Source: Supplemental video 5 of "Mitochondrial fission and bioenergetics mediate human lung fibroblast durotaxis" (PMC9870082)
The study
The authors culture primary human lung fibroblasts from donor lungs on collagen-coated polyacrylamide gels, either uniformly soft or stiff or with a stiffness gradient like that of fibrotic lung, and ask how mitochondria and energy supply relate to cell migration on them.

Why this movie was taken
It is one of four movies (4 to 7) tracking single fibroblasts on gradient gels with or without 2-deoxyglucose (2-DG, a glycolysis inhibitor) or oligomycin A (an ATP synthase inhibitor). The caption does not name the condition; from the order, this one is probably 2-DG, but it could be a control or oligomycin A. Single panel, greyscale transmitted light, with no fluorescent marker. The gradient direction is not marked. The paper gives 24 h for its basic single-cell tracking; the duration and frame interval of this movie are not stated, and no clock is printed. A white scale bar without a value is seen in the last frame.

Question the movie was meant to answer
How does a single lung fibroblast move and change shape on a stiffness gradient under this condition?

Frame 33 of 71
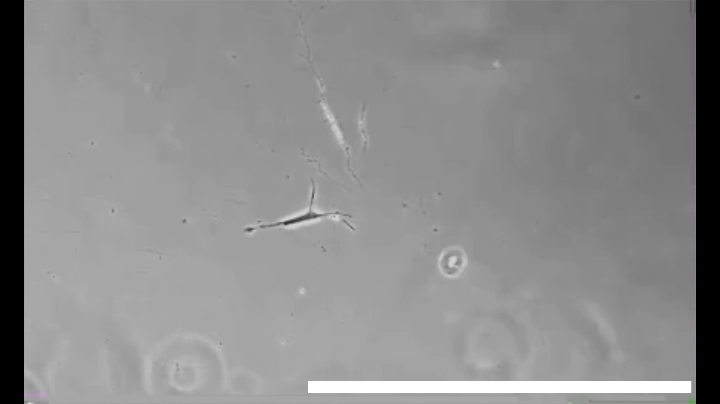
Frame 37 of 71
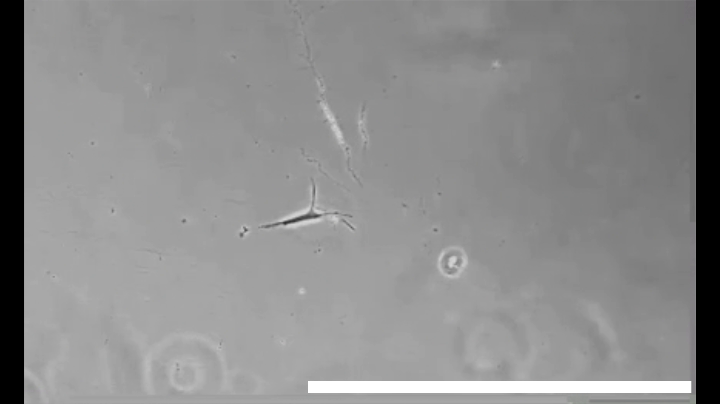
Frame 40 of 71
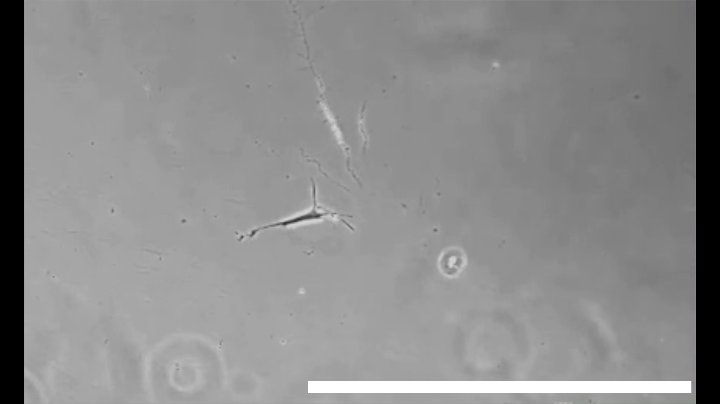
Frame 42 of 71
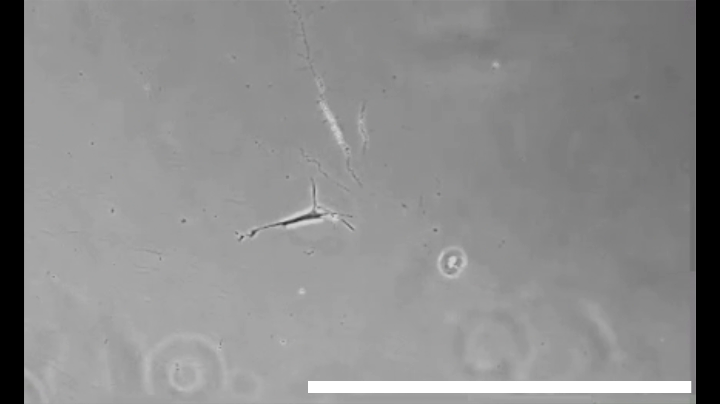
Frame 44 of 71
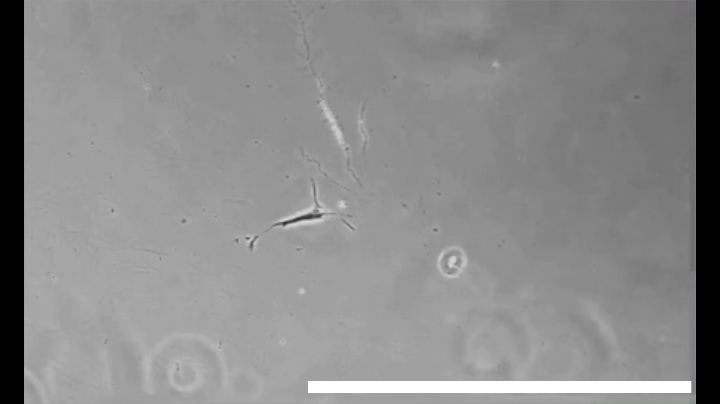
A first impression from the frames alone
A shed arm fragment may travel on its own, further than its parent cell. Seen: the lower arm's stranded piece stays nearly still up to about frame 33. It then shifts leftward in similar steps at about frames 37, 40, 44 and 49, covering roughly a body length. It changes from a thin streak to a small crescent (frames 40 to 47) and then a compact dot, and stays near that spot until about frame 61. The parent body hardly advances meanwhile. Known: anucleate fragments of several cell types can keep polarised actin and crawl, often in a crescent shape. Inference: this remnant may be a living cytoplast that migrates while the cell cannot, which would mean the motility machinery works and the cell is limited by its multiple anchors. Pull by a hidden thread, or sliding debris, could give the same track. The notes only called it loosely held.

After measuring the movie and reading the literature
Shed cell piece moves while its parent stays
In one movie, one small piece broken off a drug-treated lung fibroblast shifted about 90 micrometres while the cell stayed put, but the movie cannot show whether it crawled, was carried, or drifted.

The decisive tests for a living fragment (actin, membrane and nuclear labels, latrunculin, short intervals) cannot be run on this unlabelled movie, so only the motion is established, for one fragment of one cell.

In the first images the lower arm of the fibroblast retracts and breaks, leaving a short dark streak on the gel. The streak shortens toward the cell, then rests. From frame 33 to 49 it shifts left in four steps of 6 to 10 pixels, 34 pixels net, almost straight; with the 1000 um bar that is about 89 um. Fixed debris ends within 0.4 pixel of where it began and the body moves under 3 pixels, so neither stage nor gel carried it. Its outline goes from streak to dots to crescent to compact dot.

The observation stands with amendments. There are only 19 distinct images. The piece was not motionless before 33 and wandered after 49. At 63 it is gone and a similar dot lies 78 um away, identity unknown.

The cytoplast reading is not established. A bright blob leaving the same cell travels some 480 um just as straight in another direction, so directional travel is not diagnostic here. The crescent appears in one distinct image and lies along the direction of travel. But my passive reading has counter-evidence too: the blob is larger and bright, the directions differ, and the two other dark pieces followed in this movie did not travel. No thread was measured, although that test had no positive control. A dim grey zone under the cell expands as the fragment sets off; it may be a parent sheet, or halo and compression, since background scatter also doubled.

In other movies 0 of 2 testable pieces travelled: within 4 pixels in movie 6, and up to about 5 by eye in movie 1, where tracking was weak late. With one travelling case, no link to the drug can be drawn.

Supplemental Figure 8B shows this field as oligomycin with stiff to the right, so the piece moved toward soft. The passages and figures read show only whole-cell tracks.

Motile anucleate pieces of this size are known as blebbisomes, including from normal cells. At most this is one possible new instance. I put passive displacement or carriage at about 70 percent and crawling at 20 to 25.

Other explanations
1. Living anucleate fragment crawling (about 20-25%). For: four similar aligned steps, shape change while moving, inferred speed above the paper's control cells (231 um in 24 h), no thread seen. Against: the crescent is in one distinct image (40) and lies along the direction of travel; shape differs in every image; a similarly straight mover is nearby; 0 of 2 testable pieces in other movies travelled.
2. Pulled by a hidden thread (within the 30% above). No dark line to body, left tip or left outgrowth beyond neighbouring offsets. The line test was not checked on a known thread, so its negative is weak. A faint dot above the fragment at 37 and 40 may be a stub.
3. Drift, gel deformation, splicing: excluded for this motion.
4. Different objects taken for one (about 5% for frames 33-59; open for 61-63). Steps of 9-10 px equal or exceed the object's size, but only one such dark object lies in that area in each image.

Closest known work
Nearest opened: PMC12540046, a commentary on blebbisomes: anucleate vesicles about 10 um, up to 20 um, from normal and cancer cells, motile without a tether, with working mitochondria. Same: size (about 8-18 um here), no visible tether, motion. Differs: those bud from blebs and keep blebbing; this came from a retracted arm and no blebbing is resolved; here ATP synthase is inhibited. Left as new: at most one possible example from an oligomycin-treated lung fibroblast on a gradient gel.
Abstracts only, not opened: PMC4552846, cut anucleate fragments bleb; PMC5206284, model of still and moving lamellipodial fragments; PMC12341899 and PMC7500557, enucleated cells and migration; PMC11473597 and PMC5674152, migrasomes and broken retraction fibres left behind.
From memory, not found by search: Albrecht-Buehler 1980 on moving fragments of human fibroblasts; a lead only.

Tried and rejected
Stage drift, gel deformation and repeated frames as causes (rejected). Visible thread (none found; no positive control, fine threads not excluded). One shared flow (not supported). Grey zone as proven lamella (not settled; profiles confounded by background slope and rising scatter). Persistence as proof of crawling (rejected). First track of the bright blob locked onto the cell halo and was redone with manual seeds.

